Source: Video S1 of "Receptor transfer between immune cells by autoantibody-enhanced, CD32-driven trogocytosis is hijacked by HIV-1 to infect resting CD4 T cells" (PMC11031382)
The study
Immune cells sometimes carry surface receptors that are not typical of their own lineage. The authors co-culture donor cells with CD4 T cells to ask how this comes about, and what part the Fc-gamma receptor CD32 and antibodies play.

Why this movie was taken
It is live imaging of the cell-line model. Human 293T donor cells transiently express CD32B-GFP (green). SupT1 T cells, the targets, express LifeAct-mCherry, an F-actin marker (magenta). According to the related figure legend, the medium has IgG-depleted serum and the anti-HIV-1 envelope antibody PGT151. Spinning disc stacks (100x, 0.5 µm z-steps, up to 30 µm above the coverslip) were taken every 80 s for about 4 h at low light and restored by machine learning. Single 3D view: green is a segmented, rendered surface; magenta is a maximum intensity projection. Green objects centred within 800 nm of the coverslip were filtered out. Clock is h:min:s; grid spacing is not stated.

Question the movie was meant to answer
How do the donor cells behave around the T cells over time, and what happens to the CD32B-GFP signal?

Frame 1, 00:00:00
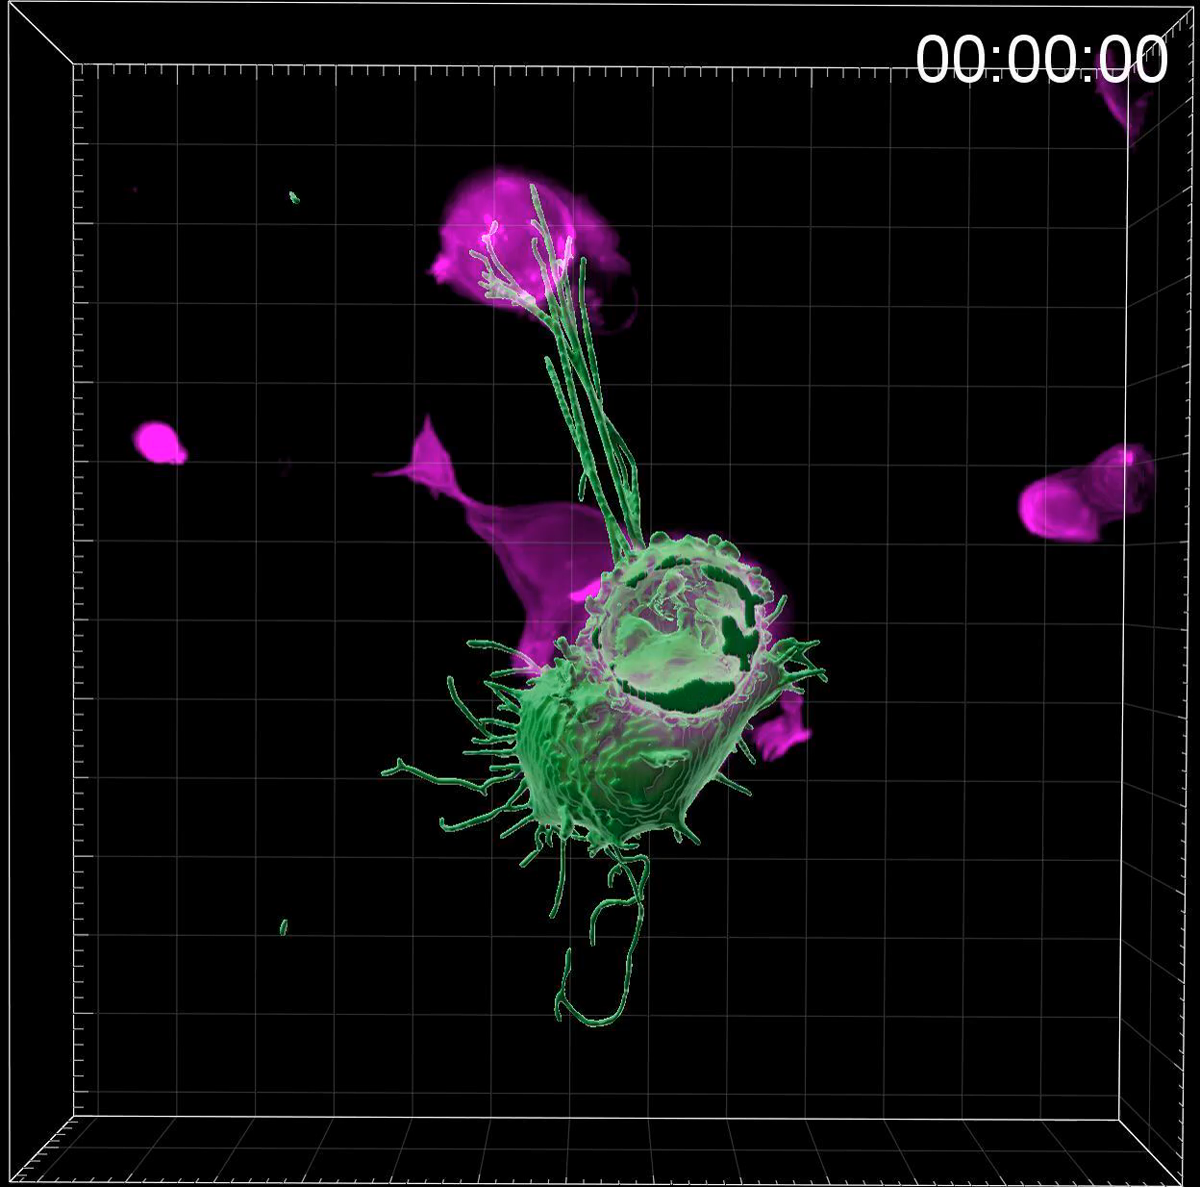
The system pairs a 293T donor cell, carrying the Fc-gamma receptor CD32B-GFP in its membrane, with SupT1 T cells whose F-actin is marked by LifeAct-mCherry. CD32B normally binds the Fc part of IgG, best when antibodies are clustered, and in B cells and myeloid cells it dampens activation. 293T cells lack that immune program, so the model asks whether receptor-bearing membrane can reach a T cell through contact, as in trogocytosis, or by released vesicles. PGT151 supplies IgG, but the background does not say that these T cells display its Env target, so antibody bridging cannot be assumed.

At the start, the donor is already reaching out. CD32B-GFP outlines its body and many filopodium-like processes, so the receptor extends along them. A bundle longer than the cell body spans the gap to a rounded T cell, its tips fanning out and branching over it, which suggests adhesion, though the projected F-actin signal cannot prove contact. A second, stretched T cell lies against or under the donor. The donor's open top is probably where the tall cell leaves the stack, rather than a phagocytic cup. Two small CD32B-positive fragments lie away from any T cell; no detached receptor patch is evident on a T cell yet.

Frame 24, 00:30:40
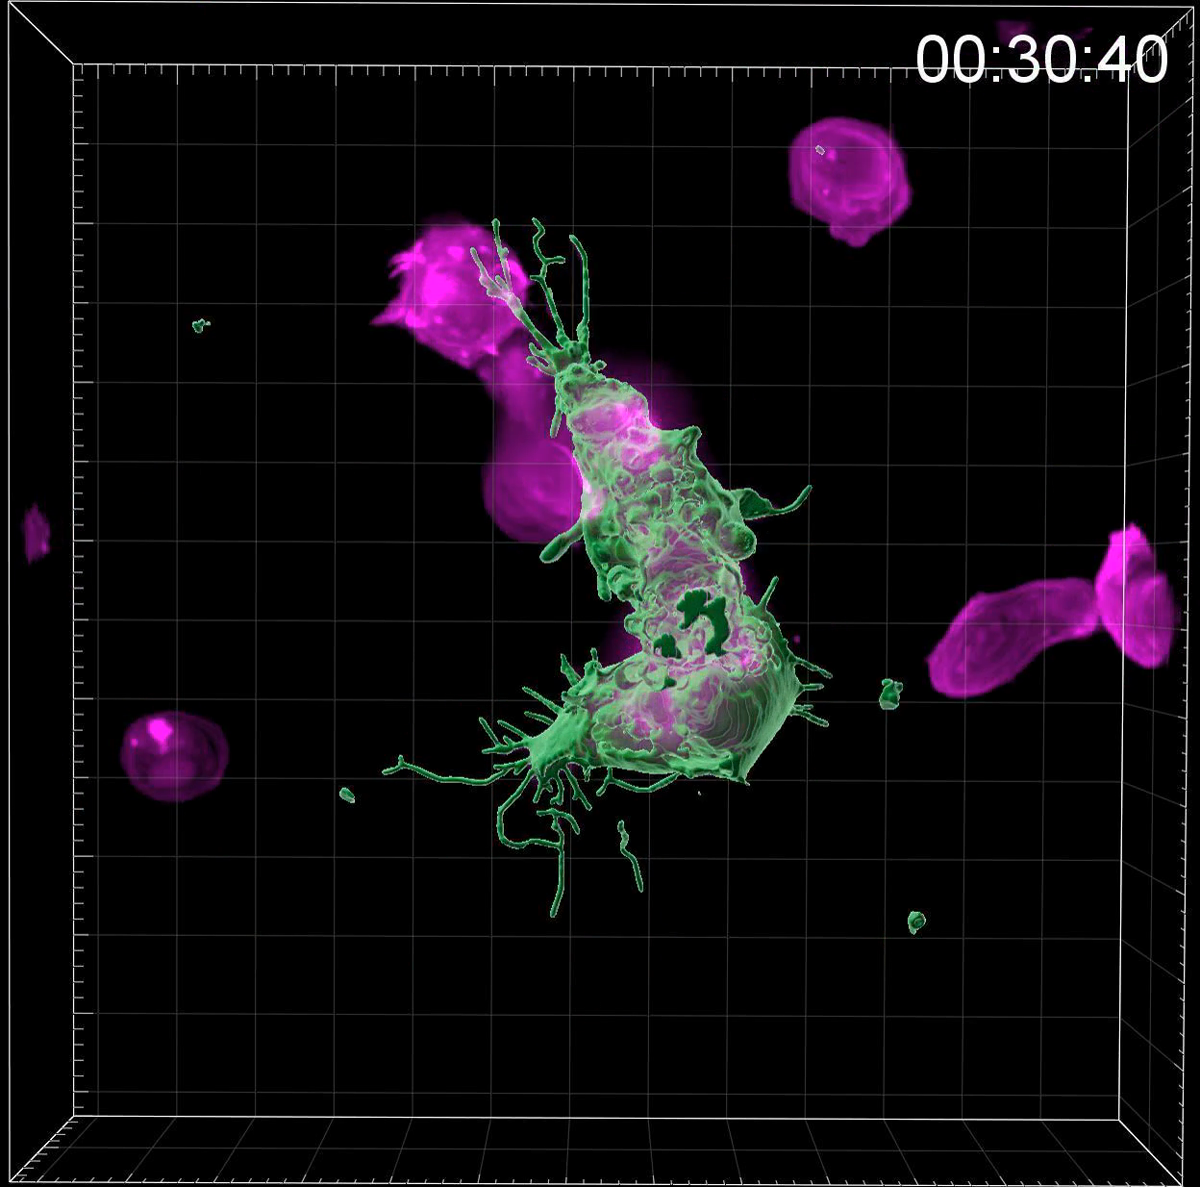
The donor cell is moving its body toward the T cell that its filopodia already reached. From about 10 minutes, a lobe covered in rounded blebs pushes out along the bundle. By 30 minutes it has lengthened and tapered, and the free processes are much shorter while their tips still overlie the T cell. The bundle probably acts as an adhesive track, with cortical contraction and pressure driving the blebs. The rear keeps its fibres, so the cell stretches rather than relocates. The waist behind the lobe could also suggest division, but no separation is seen. The donor's open top has largely closed, supporting the earlier reading of a tall cell cut off by the stack.

A second T cell reshapes repeatedly along the donor's flank, so proximity does not immobilise it. Loose CD32B-positive fragments persist, and one tiny speck now overlies a newly arrived T cell away from the donor. That may be a captured vesicle, but projection cannot establish attachment.

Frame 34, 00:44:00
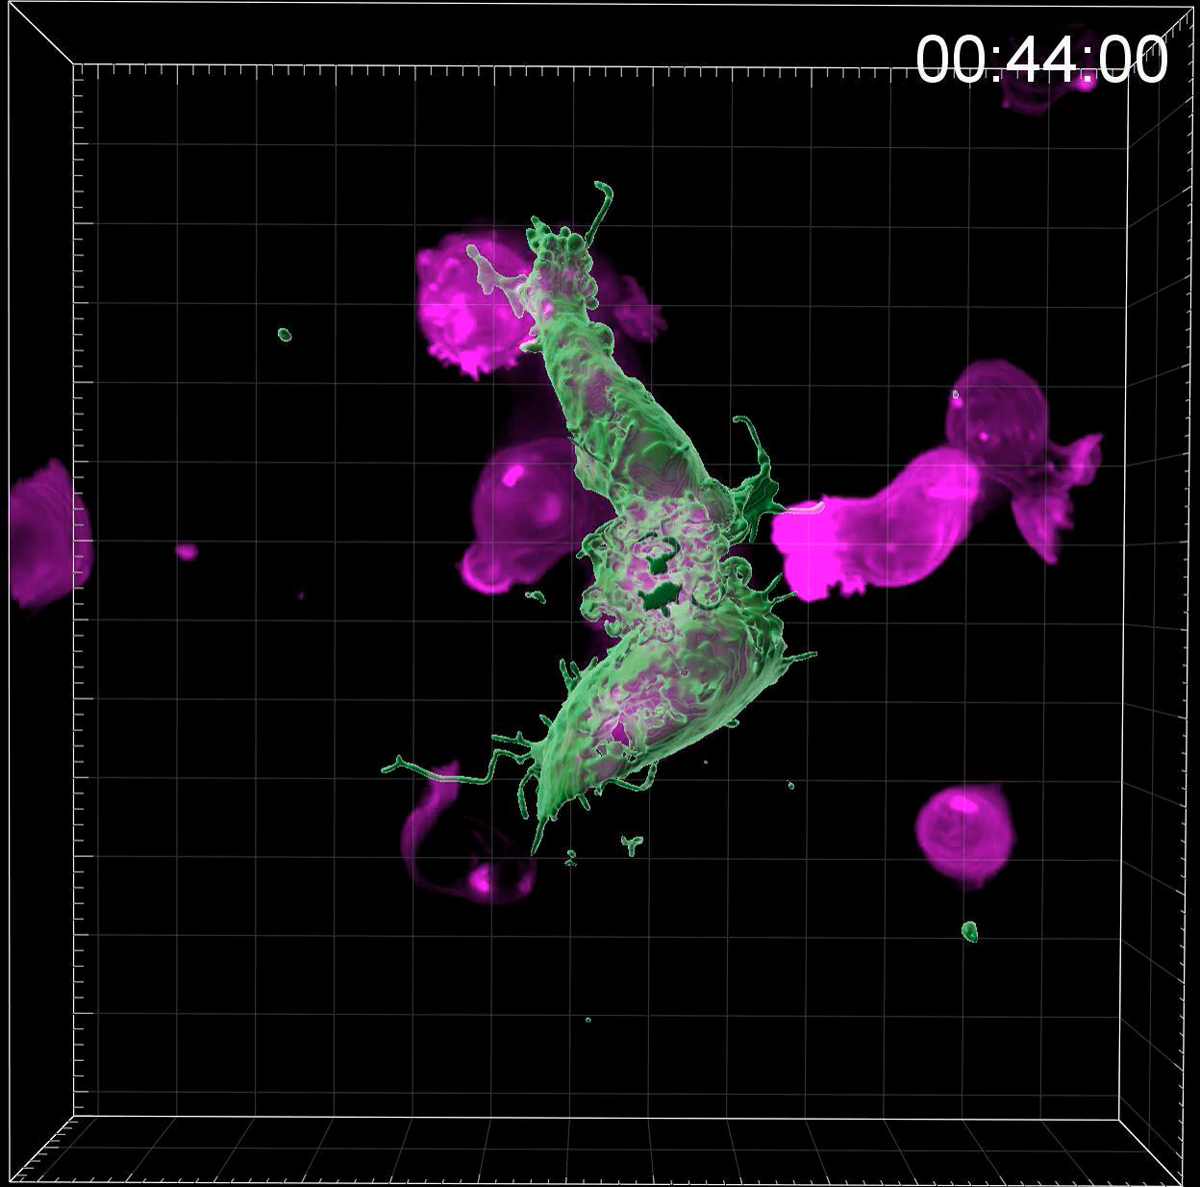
The donor has closed the gap: by about 33 minutes its advancing lobe reached the rounded T cell, replacing most of the free filopodia with cell body. The lobe then thinned into a smoother arm with a blebbed tip, while a branched CD32B-positive process still overlies the T cell. The T cell barely moved, so the donor probably pulls itself along adhesions. Blebs now cluster at the tip and waist, consistent with local cortical contraction. Some rear fibres have shortened or disappeared, leaving small fragments, although filtering near the coverslip could also break them up.

Another T cell crawls toward the donor's flank, its broad front rich in F-actin, as expected of actin-driven migration. At 44 minutes a thin CD32B-positive process overlies that front, suggesting new contact.

The speck noted earlier is again seen on its T cell after that cell has travelled and reshaped, which strengthens the case for attachment or uptake. How it got there was not seen.

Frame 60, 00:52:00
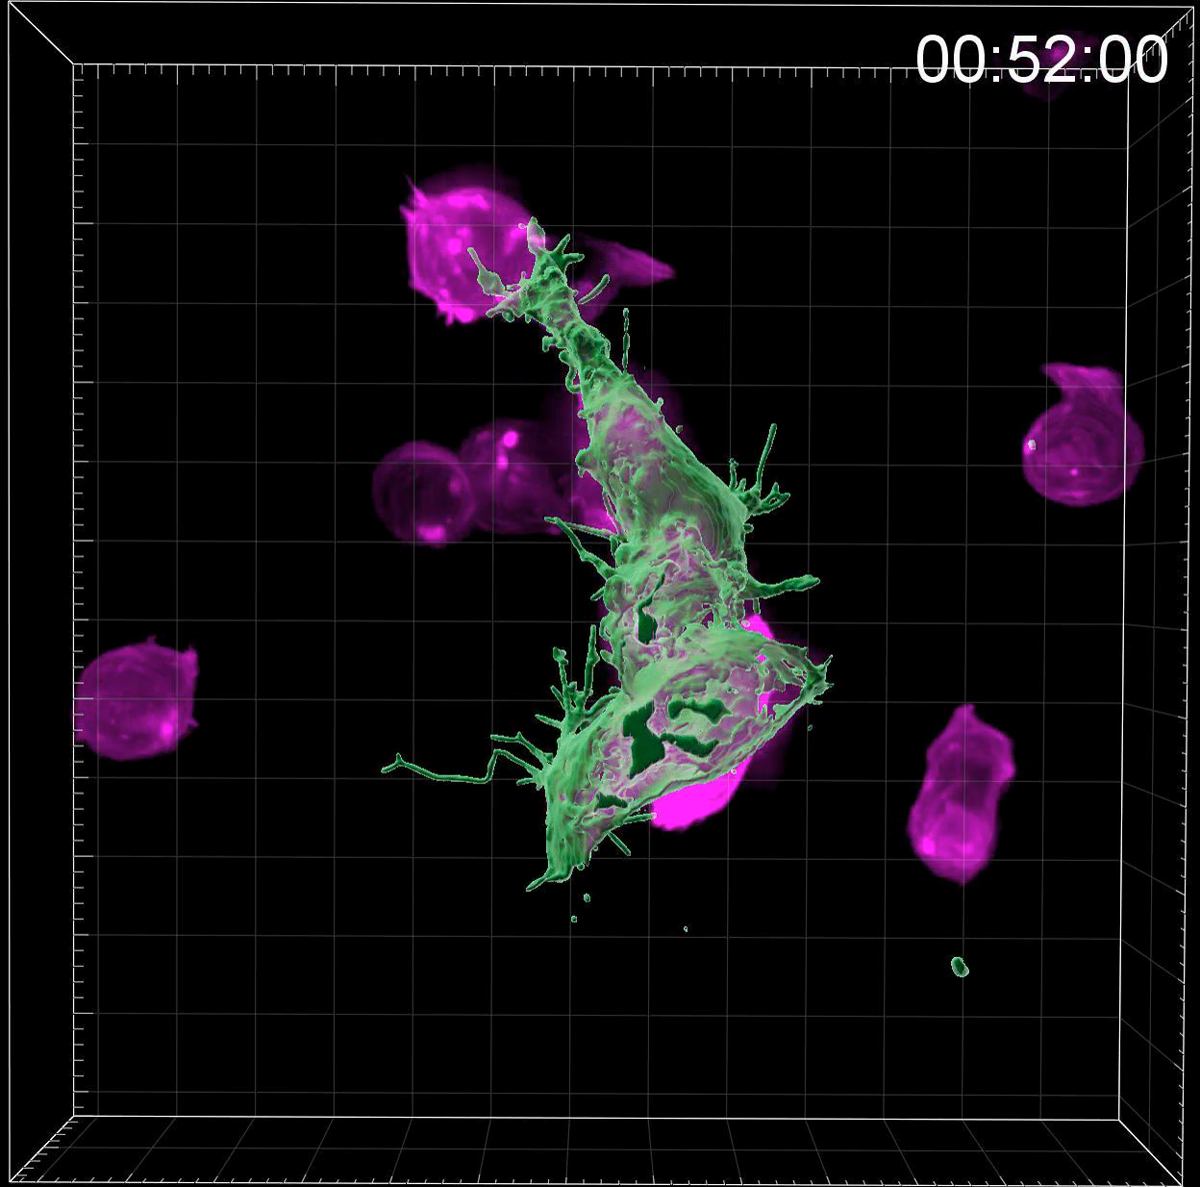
The migrating T cell now carries donor-derived receptor. At about 45 minutes, where the authors mark the first transfer, two CD32B-GFP specks sit on its rear, a cell length from its contact with the donor. No speck is resolved on it between 36 and 44 minutes, and the authors' own side view places the start of the event at the first filopodial overlap at 44:00, so the specks most likely appeared within one 80 s interval of this contact. Their detachment was not seen. Rearward cortical flow would have to be fast to carry them that far; they could also have been hidden, or come from the speck-bearing T cell that its rear was touching.

Donor filopodia then curl around the T cell's F-actin-rich front, confirming the overlap seen earlier. By 52 minutes the T cell has left that hold and squeezed along or under the donor's rear body, with specks still near its trailing end, probably the same ones. Contact therefore does not stop it at once. Openings appear in the donor above it, perhaps because the body is lifted beyond the stack.

The donor's waist has lost most blebs and sprouted filopodia, suggesting actin has re-formed beneath the membrane. Its arm thins as the first T cell shifts away, consistent with an adhesive tether under tension.

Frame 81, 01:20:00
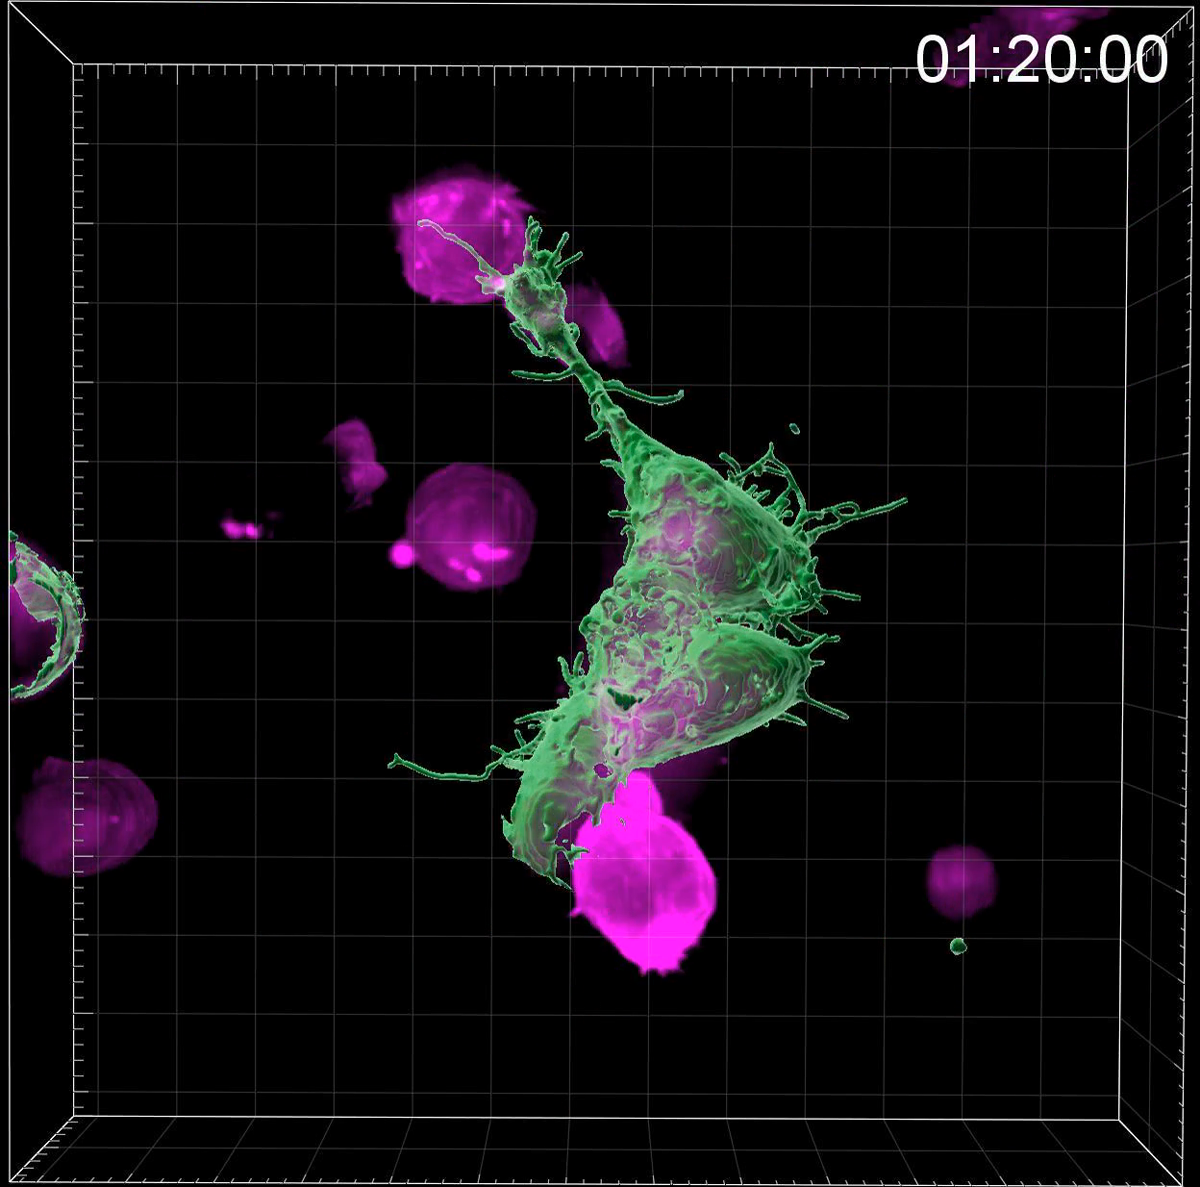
The donor's rear holds the migrating T cell close for about 25 minutes while that cell keeps probing, so contact probably slows its escape without freezing its actin. The T cell pushes out an F-actin-rich lobe at about 56 minutes, pulls it back, spreads along the flank, and by 1:20 has moved most of its body clear, with a neck still reaching under the donor. A receptor speck is seen on it in most frames from 1:00 to 1:08, largely on the side away from the donor, and again at 1:13 and 1:18. It is not resolved at 1:20, so it is probably only turned out of view; a link to the first transfer's specks is likely but unproven.

Donor filopodia also touch a T cell on the opposite flank around 1:10 to 1:14. It then rounds up away from them with no evident receptor, so brief contact does not guarantee detectable transfer.

The donor's arm narrows to a thin tether with a bulbous tip, still sending a filopodium over the first T cell. Meanwhile its body gathers into two mounds with a deepening cleft; division or two overlapping donors remain possible. Most openings close, supporting stack clipping.

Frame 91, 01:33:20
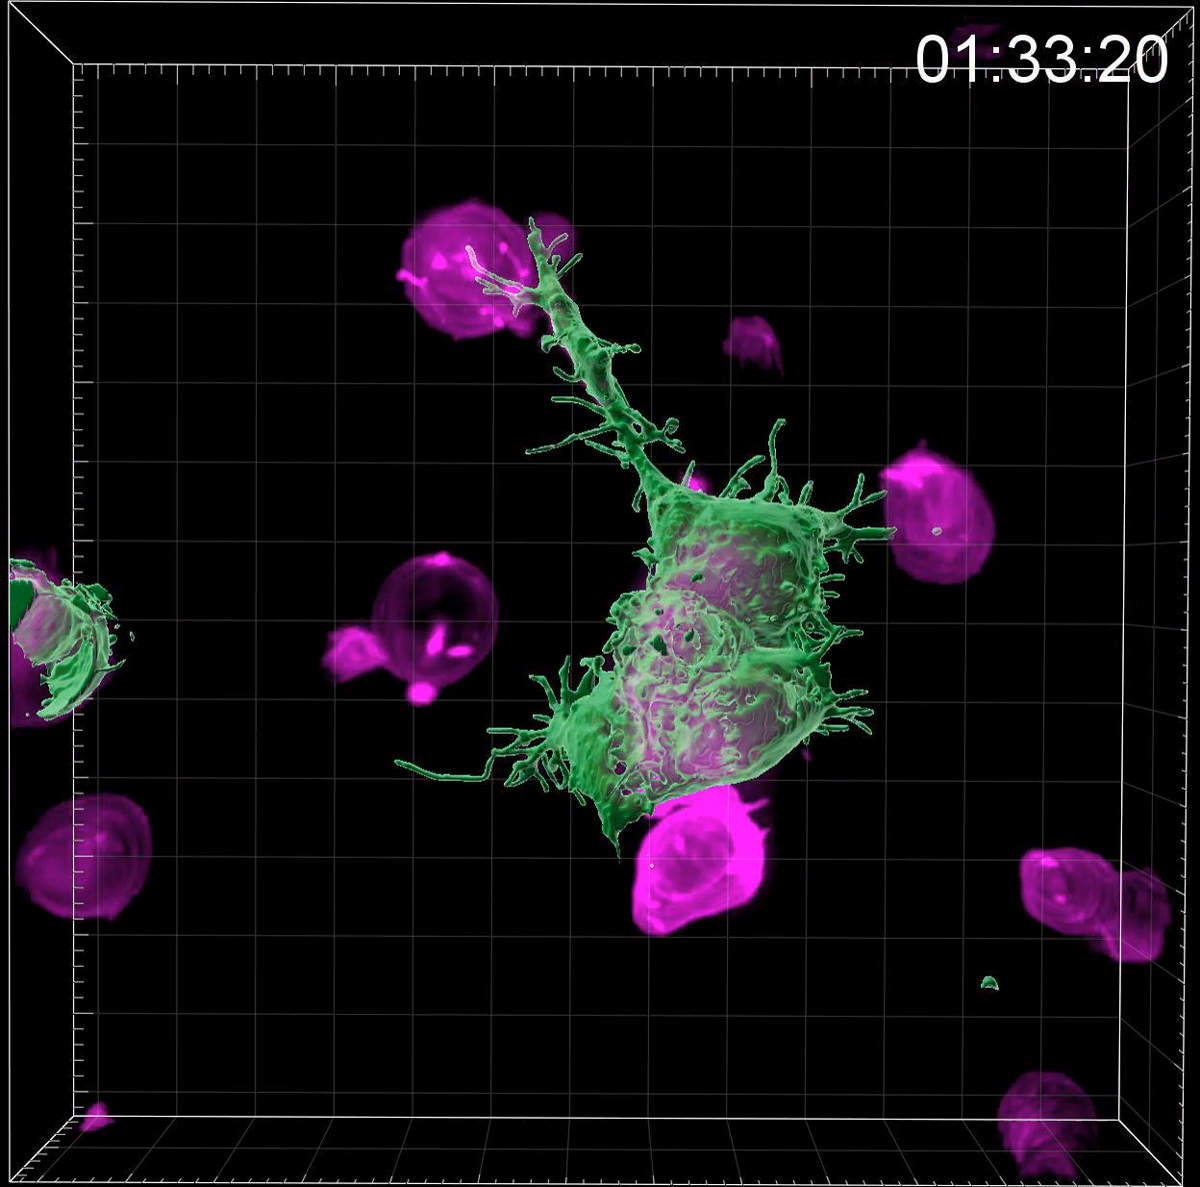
The migrating T cell slips its body free of the donor but stays beside it. By 1:24 it has rounded up, with fine CD32B-positive processes bridging to it, probably filopodia or retraction fibres. It pushes an F-actin-rich lobe away at 1:30, then reaches back under the donor edge by 1:33. It still carries a receptor speck, visible in several frames from 1:28 to 1:33, so it has kept membrane for most of the time since the first marked transfer, assuming the specks are the same.

Another T cell crawls in with a ragged actin front toward the flank away from the field's other donor. At 1:25 a donor filopodium reaches its leading edge, and in that same frame a CD32B-positive speck lies at its far rear; none is resolved 80 s earlier. The speck then stays on the cell in every frame to 1:33 while filopodia touch it repeatedly. An earlier encounter is the simpler source, because the contact is at the opposite pole, but very rapid pick-up and rearward transport cannot be ruled out.

The donor's tether tip loses its bulb as the arm evens out and sprouts side filopodia, probably by redistributing cytoplasm and membrane. Its rear draws in and the cleft becomes shallower, weakening the division reading.

